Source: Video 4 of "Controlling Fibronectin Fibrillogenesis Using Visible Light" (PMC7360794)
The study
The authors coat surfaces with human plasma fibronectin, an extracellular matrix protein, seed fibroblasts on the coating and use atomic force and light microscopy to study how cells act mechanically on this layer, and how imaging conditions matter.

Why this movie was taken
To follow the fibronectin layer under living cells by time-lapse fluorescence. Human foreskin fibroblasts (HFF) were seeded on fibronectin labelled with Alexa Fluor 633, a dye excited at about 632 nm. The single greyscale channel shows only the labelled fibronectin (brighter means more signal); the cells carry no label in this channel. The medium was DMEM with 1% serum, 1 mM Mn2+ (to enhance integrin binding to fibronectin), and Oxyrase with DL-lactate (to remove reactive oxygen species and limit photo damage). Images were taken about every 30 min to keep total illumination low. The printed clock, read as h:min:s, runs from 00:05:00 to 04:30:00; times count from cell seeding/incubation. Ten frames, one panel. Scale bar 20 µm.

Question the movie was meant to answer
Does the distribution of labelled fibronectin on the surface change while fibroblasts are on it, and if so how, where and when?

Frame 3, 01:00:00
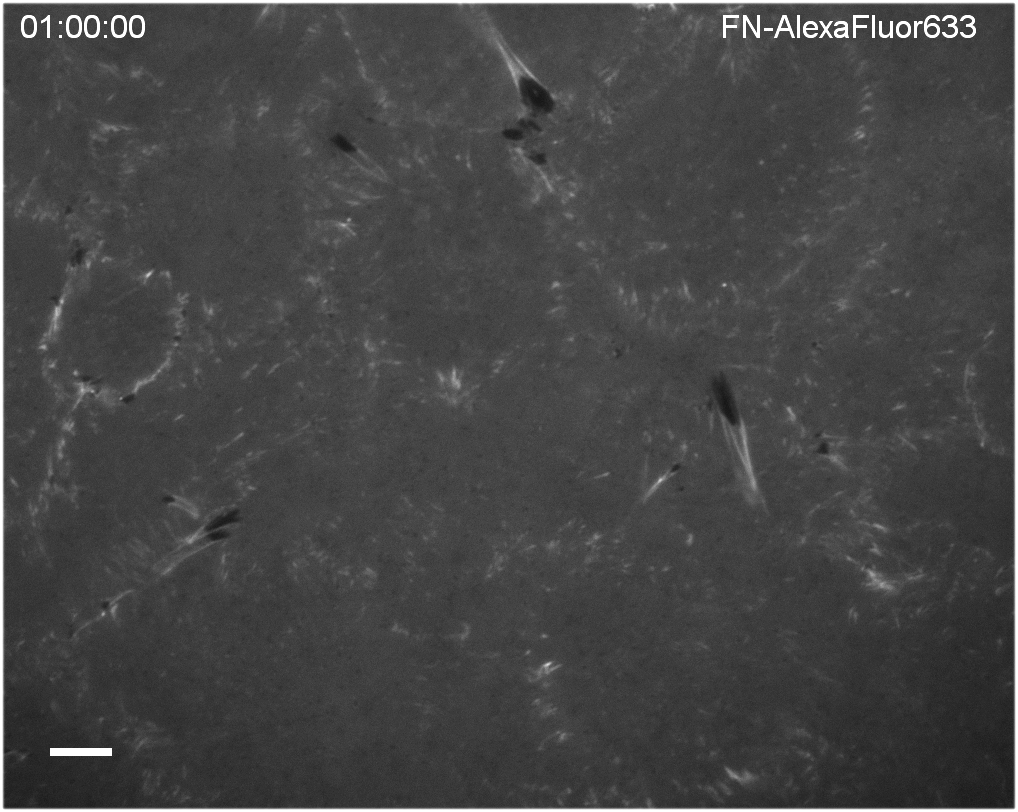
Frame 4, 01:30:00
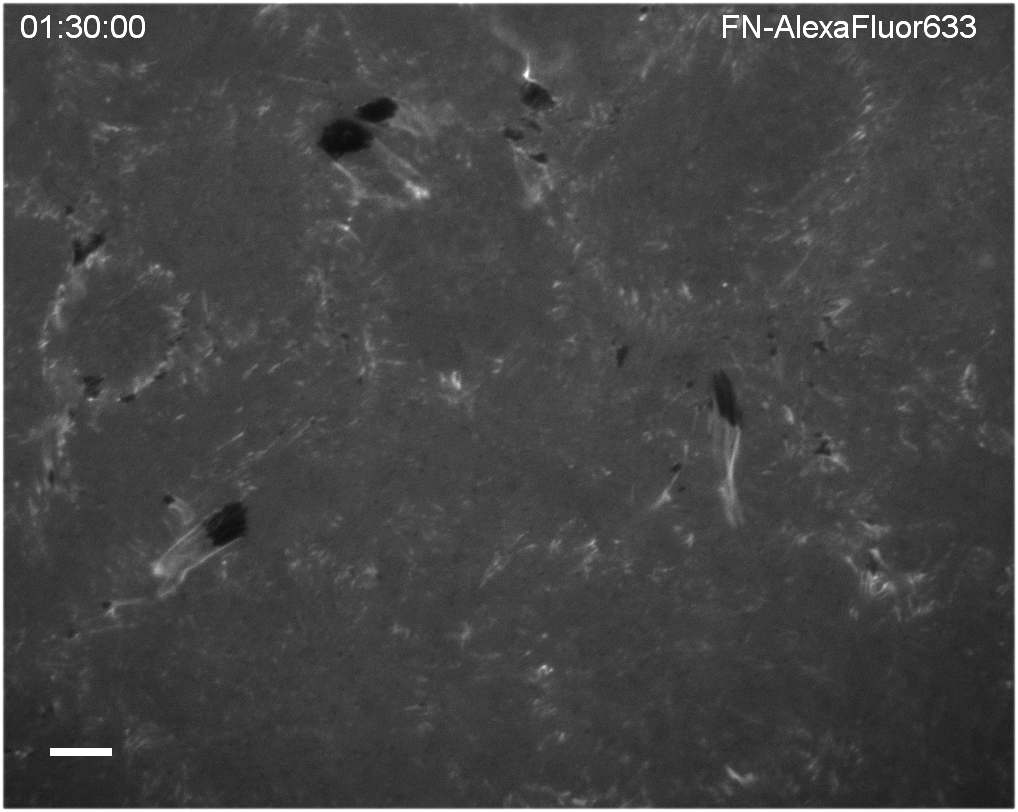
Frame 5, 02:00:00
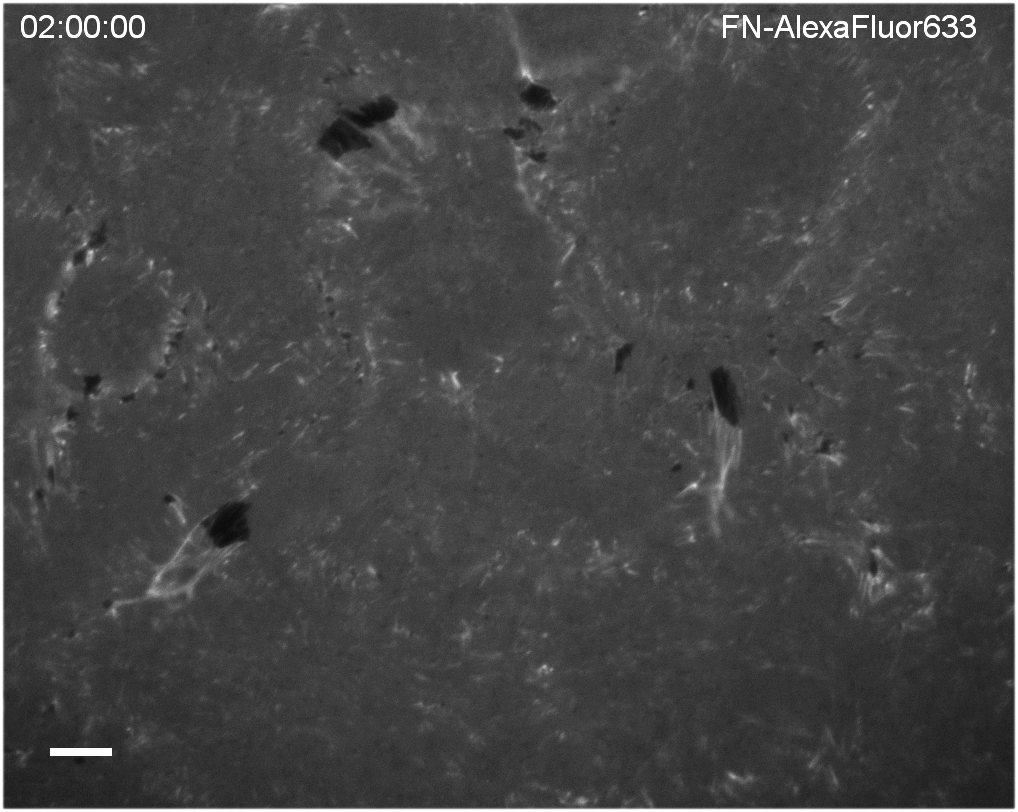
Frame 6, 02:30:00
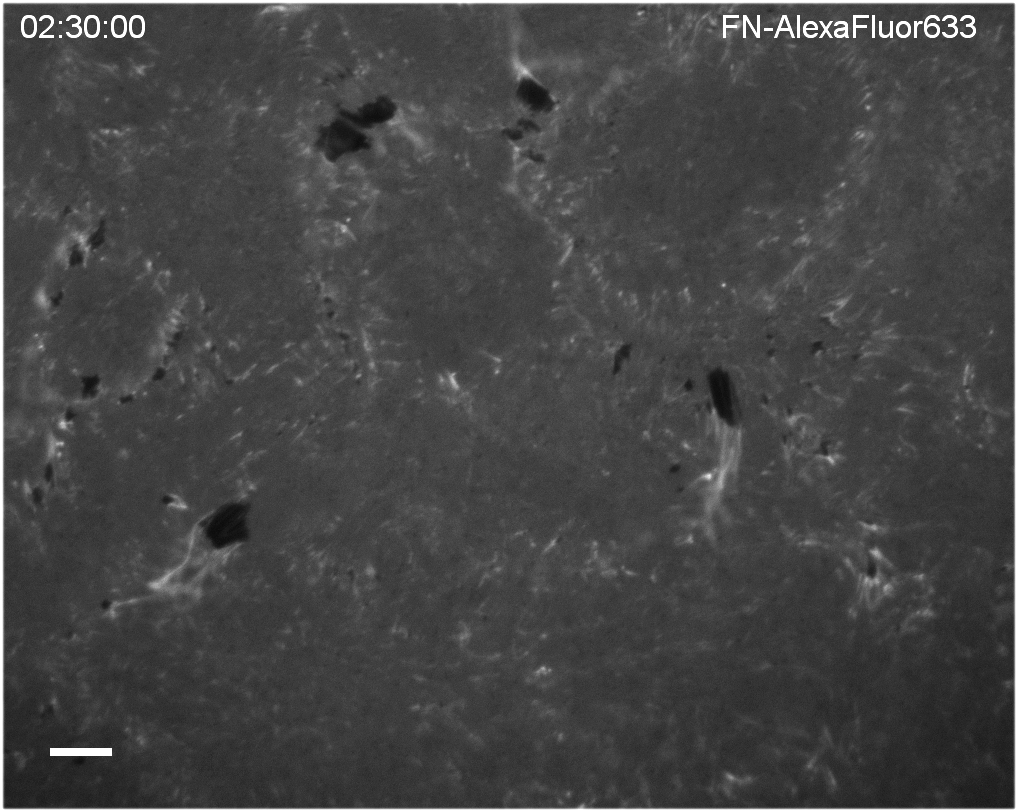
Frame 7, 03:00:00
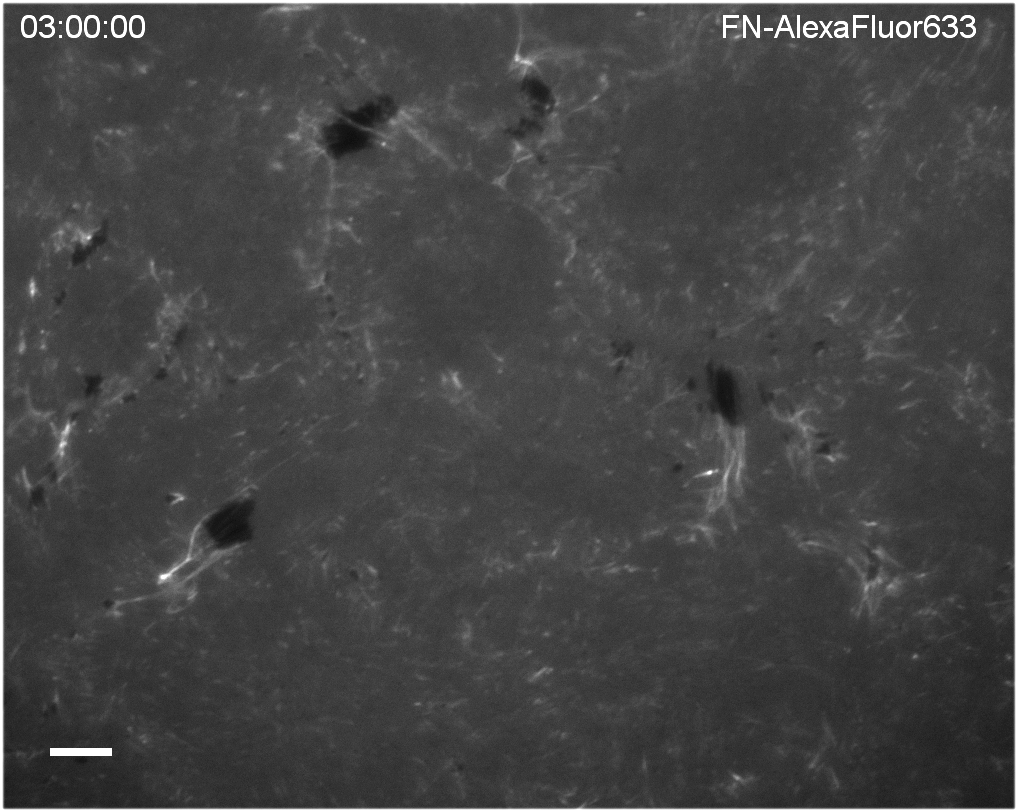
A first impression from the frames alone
Two independent large holes share a two-rail geometry: bright strands leave the two corners of one hole edge, with fainter material between them. Seen: at both sites two main strands start near opposite corners of the hole's pulled side, with haze or a weaker web between them, and at the looped site they converge on a node. Inference: fibronectin may come off as a coherent flap whose free lateral edges curl or neck into thick hems, as in peeling a thin film, rather than as many fibrils drawn one by one at adhesions. This would mean the adsorbed layer has in-plane cohesion and that some early 'fibrils' are rolled sheet edges. The alternative is two separate adhesions or actin bundles pulling at the corners.

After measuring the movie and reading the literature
Bright paired strands trail from holes in fibronectin
At two large holes that fibroblasts opened in a fibronectin coating, bright strands trail from the corners with a thin web between them, but most other holes lack this pattern, the strand number changes, and whether the coating peels as a sheet cannot be told from this movie.

Fibroblasts pull on the fibronectin beneath them, and here they bare the glass. The question was whether two large holes share a two-rail shape that reveals a peeling film with hemmed edges.

The evidence that would decide this is missing. The movie has no adhesion or actin label, no depth information and a 30 min interval, and none of the three other movies shows large holes at the frames sampled. The one mechanistic test I could run failed to help: stripes on the hole floors line up with the strands outside in 0 of 6 site-frames.

What is seen is narrower. Paired strands leave one edge at 4 of about 13 holes, by eye, with a fifth doubtful. At the looped site two outer strands leave opposite corners in frames 4-10, but the site began as two slots. The upright site began as one slit with one strand, then showed three, and looks two-sided only late. Transverse counts run from one to five, so two is not a rule.

A weak web is there most of the time. Signal just inside the rails exceeds that just outside in 11 of 14 site-frames, failing in looped frames 6-7 and upright frame 8. The darkest gap beats the random 95th percentile in 11 of 12, though the random maximum in only 8. Its thinnest part is about 10-30% of a layer. The trail's summed signal is 0.7-1.1 of the missing width from frame 4 and above random p95, yet some random maxima match it, and dequenching, recruitment and camera offset prevent a mass balance.

Floor stripes along the pull are repeatable at the looped hole (split-half r 0.78-0.88) and weak at the upright (0.17-0.38).

I hold, at about 45%, that partly connected pieces of layer were stripped and gathered into cords. Separate adhesion-drawn fibrils (32%) remain a strong rival; a single flap with curled hems (20%) is less likely and cannot be excluded. This applies to the two followed holes only.

The source paper already reports removal and dark areas, and Figure 6B shows both sites. The nearest opened paper, PMC3090403, shows black removal zones at focal adhesion plaques with bright fibrils of removed fibronectin; PMC7878842 shows detachment by cells on weak surfaces. What is left is a time course of strand shape and an open question about film cohesion, best settled by adhesion co-labelling and fixed AFM of the web.

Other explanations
1. Separate fibrils drawn by separate adhesions or actin bundles at the corners, about 32%. For: two slots in f3 and one slit with one strand in f2; strands of the (770,390) hole run to different targets; 8 of 13 holes show no pair. Against: web above blur control in 11 of 14 site-frames; content near hole width. Adhesions unseen.

2. One coherent flap with curled or necked hems (first reader), about 20%. For: corner position, web, content, V shapes at 4 of 13 holes. Against: f2-f3 history, variable strand count, 8 of 13 holes without it, web absent by blur control in looped f6-f7, and rim test for bright hole-side hems inconclusive (side medians near 0). Curl cannot be resolved.

3. Optical or display artefact, about 3%. Against: drift at most 1 px, holes persist 7-8 frames, strands move while field does not.

Caution: brightness is not mass. Box excess at the looped site in f10 is about 237,000 against a deficit of about 75,000; unrelated fibrils, recruitment, dequenching and camera offset could add.

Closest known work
Nearest opened: PMC3090403 (passages). Adsorbed FN after 2.5 h shows black areas from removal and bright fibrils of removed FN, dark zones mostly coincident with focal adhesion plaques. Same process; fixed images. Left as new here: only the time course and the corner-strand-plus-web shape at 2 followed holes (4 of 13 with pairs). It cites Grinnell 1986 and Avnur & Geiger 1981, not opened.

PMC7360794 (source, opened): same movie; removal reported, geometry not.

PMC7878842 (opened, passages): cells detach FN more from weaker silk interfaces, leaving dark areas; no strands described.

PMC9462884 (opened, passages): tensin3 and fibrillar adhesions; passages found were methods only and did not bear on holes.

Searches on FN sheets rolling into fibres and coating delamination gave no match; the open search is limited.

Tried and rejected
Scale bar first misread as 90 px, corrected to 62. First hole script failed. Fixed-position profiles mixed in neighbours; replaced. Rim test for hems inconclusive. Box mass budget rejected. Clipped content has noise bias (null medians 83-140), so raw values checked. Stripe-to-strand alignment gave no support in 0 of 6, so the strip reading was lowered from 60% to 45% and the claim of stripes narrowed to the looped hole for repeatability. Census scored by eye by one observer.

